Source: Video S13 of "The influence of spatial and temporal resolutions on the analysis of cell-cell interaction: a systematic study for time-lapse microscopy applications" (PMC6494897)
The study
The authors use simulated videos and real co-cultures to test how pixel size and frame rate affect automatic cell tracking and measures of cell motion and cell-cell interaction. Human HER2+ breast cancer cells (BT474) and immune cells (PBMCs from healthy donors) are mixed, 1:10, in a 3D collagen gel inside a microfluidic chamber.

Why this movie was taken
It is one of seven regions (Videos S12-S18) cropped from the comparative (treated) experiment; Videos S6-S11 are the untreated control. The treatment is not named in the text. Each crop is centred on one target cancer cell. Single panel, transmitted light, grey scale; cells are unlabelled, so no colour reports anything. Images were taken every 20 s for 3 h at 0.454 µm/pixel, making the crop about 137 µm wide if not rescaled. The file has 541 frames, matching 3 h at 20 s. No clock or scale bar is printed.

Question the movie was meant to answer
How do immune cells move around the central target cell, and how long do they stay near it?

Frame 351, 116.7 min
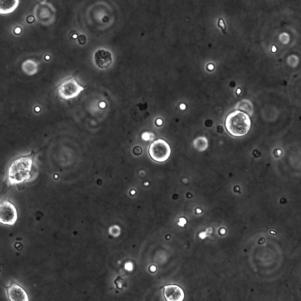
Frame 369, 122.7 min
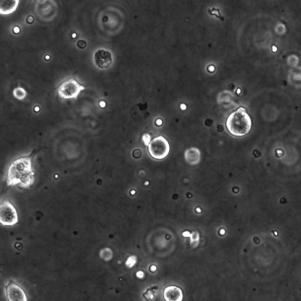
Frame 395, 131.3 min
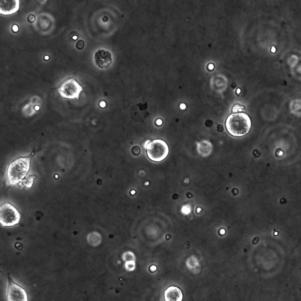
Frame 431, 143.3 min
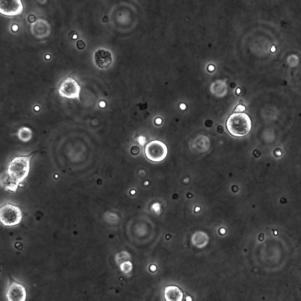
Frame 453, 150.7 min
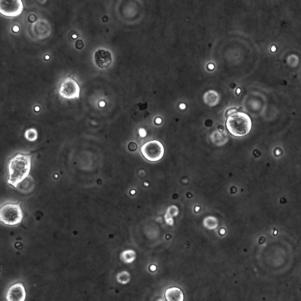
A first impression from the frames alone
Field-wide shift of motile cells from branched or spindle forms to rounded forms. In the first two hours, motile cells repeatedly show thin, dark-edged branches and spindles (for example 10.7, 25.7, 30.7, 46, 52.7, 61, 87 and 92 min). From about 125 min, and especially from 149 to 174.7 min, most sharp motile cells are smooth rings or two-lobed forms, yet several still move. The notes follow shape cycles in single cells but not this population trend. Amoeboid cells are known to switch between protrusive and rounded, blebbing or contractile modes. Loosened or channelled collagen, medium or oxygen changes, phototoxicity or the treatment could each cause a shift. Still bodies keep similar sharpness, which argues against a large focus change.

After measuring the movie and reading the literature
Rounded cells late look mostly out of focus
The roaming immune cells in this movie do change over three hours from solid and branched to ring-like, but the rings widen, dim and turn solid again as cells out of the focal plane would, so depth, which was not measured, is a likelier cause than a new way of crawling.

No z-stack exists, so depth itself could not be tested; what follows separates what is seen from what is inferred.

The first reader noticed that roaming immune cells in Video S13 look branched or spindle-shaped in the first two hours and ring-like in the third. That change is seen. Among moving objects, solid in-focus ones fall from about 7 to 3 per frame while rings rise from 2.2 to 5.2. Dark branches become rare after about 120 min, though the statistical support is weak (p = 0.028 in one of five movies tested) and circularity hardly changes. The file has no repeated frames, drift is under a pixel, and static bodies stay sharp.

The rings are best read as cells a little out of focus. In 17 of 17 S13 tracks with enough ring samples, the ring widens as it dims; the same holds in 86 of 91 tracks over six movies. One cell followed for 80 minutes goes from a solid spot to a ring nearly twice as wide and half as bright. Eighteen of 47 ring tracks also switch between ring and solid. Dim discs increase as well and the total does not fall. Sharp static bodies exclude a shift of the microscope's focus, but not movement of cells in depth, and the chamber is 200 um high.

Some measurements speak against this or do not help. Only 7 of 47 ring tracks join the dim class and 4 of 47 fully reverse; rings show almost no outer fringe; a spreading cell could also widen and dim; and rings move faster than solid objects here. I therefore put depth at about 70%, not higher.

The trend is not general. S14 shows a weaker form, but overlaps S13 by about a quarter of its area. Control S6 loses solid cells without gaining rings, control S7 is flat, and treated S16 and control S9 go the other way; the branch rise in S9 is stronger than the fall in S13. This speaks against treatment, light or medium as a common cause, and fits chance changes in which few cells lie in the plane.

The paper measures tracks and interaction times, and I found no shape time course; Figure 6 shows similar ring-like cells. The nearest paper opened describes reversible shape oscillation of T cells in collagen. A real rounding on leaving a surface remains possible, about 12%. The use of this finding is a caution for shape scoring in single-plane movies of 3D gels.

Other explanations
1. True switch from branched to rounded amoeboid migration, about 15% as main cause. For: branches become rare, rings keep moving. Against: 18 of 47 ring tracks switch with solid, 17 of 17 widen as they dim; circularity hardly moves.
2. Cells leave a flat surface, where they spread, and round in the gel: depth plus real shape change; about 25% as a contributor. For: branches lie in the plane of sharp debris and tumour cells. Against: which plane this is, is not stated.
3. Medium, oxygen, light or loosened gel, about 5%: S16 and S9 go the other way.
4. Treatment, under 5%: controls S6 and S7 also lose branches and treated S16 keeps its solid cells.
5. Stage focus drift or repeated frames, under 5%.
6. Chance turnover of few cells in one small crop, about 30% as a contributor to the timing: opposite trends between crops, bursts in the branch traces.

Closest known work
PMC9090490 (opened, passages read), nearest: T cells in 3D collagen alternate run and stop modes, run cells longer and thinner, shape oscillating about every 100 s. Same: reversible shape change in collagen. Differs: 3D light-sheet, mouse T cells, no hour-scale drift of a population.
PMC10557721 (not opened, abstract opening): T cells mix amoeboid and mesenchymal modes; septin suppression forces a switch.
PMC3338483 (not opened, abstract opening): gels are stiffer near a rigid support, altering glioblastoma cells; relevant to the surface rival.
What is left as new: nothing biological that is shown; a caution that single-plane shape scores in 3D gels mix depth with shape. That rings mean defocus in phase-type images is established knowledge; my searches found no paper on this exact confound.

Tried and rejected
Generic circularity and dark-pixel score, contaminated by static bodies; replaced by masked branch detectors at three thresholds. Radial profile with empty sub-pixel centres; redone with interpolation. Census including static bodies; redone with moving objects only. First overlap test used a patch running off the S14 frame and failed (0.47); a smaller patch found the overlap (0.97). Not run: a static-ring control for the radius-brightness link, blind scoring of shapes, correction for identity swaps in automatic tracks.

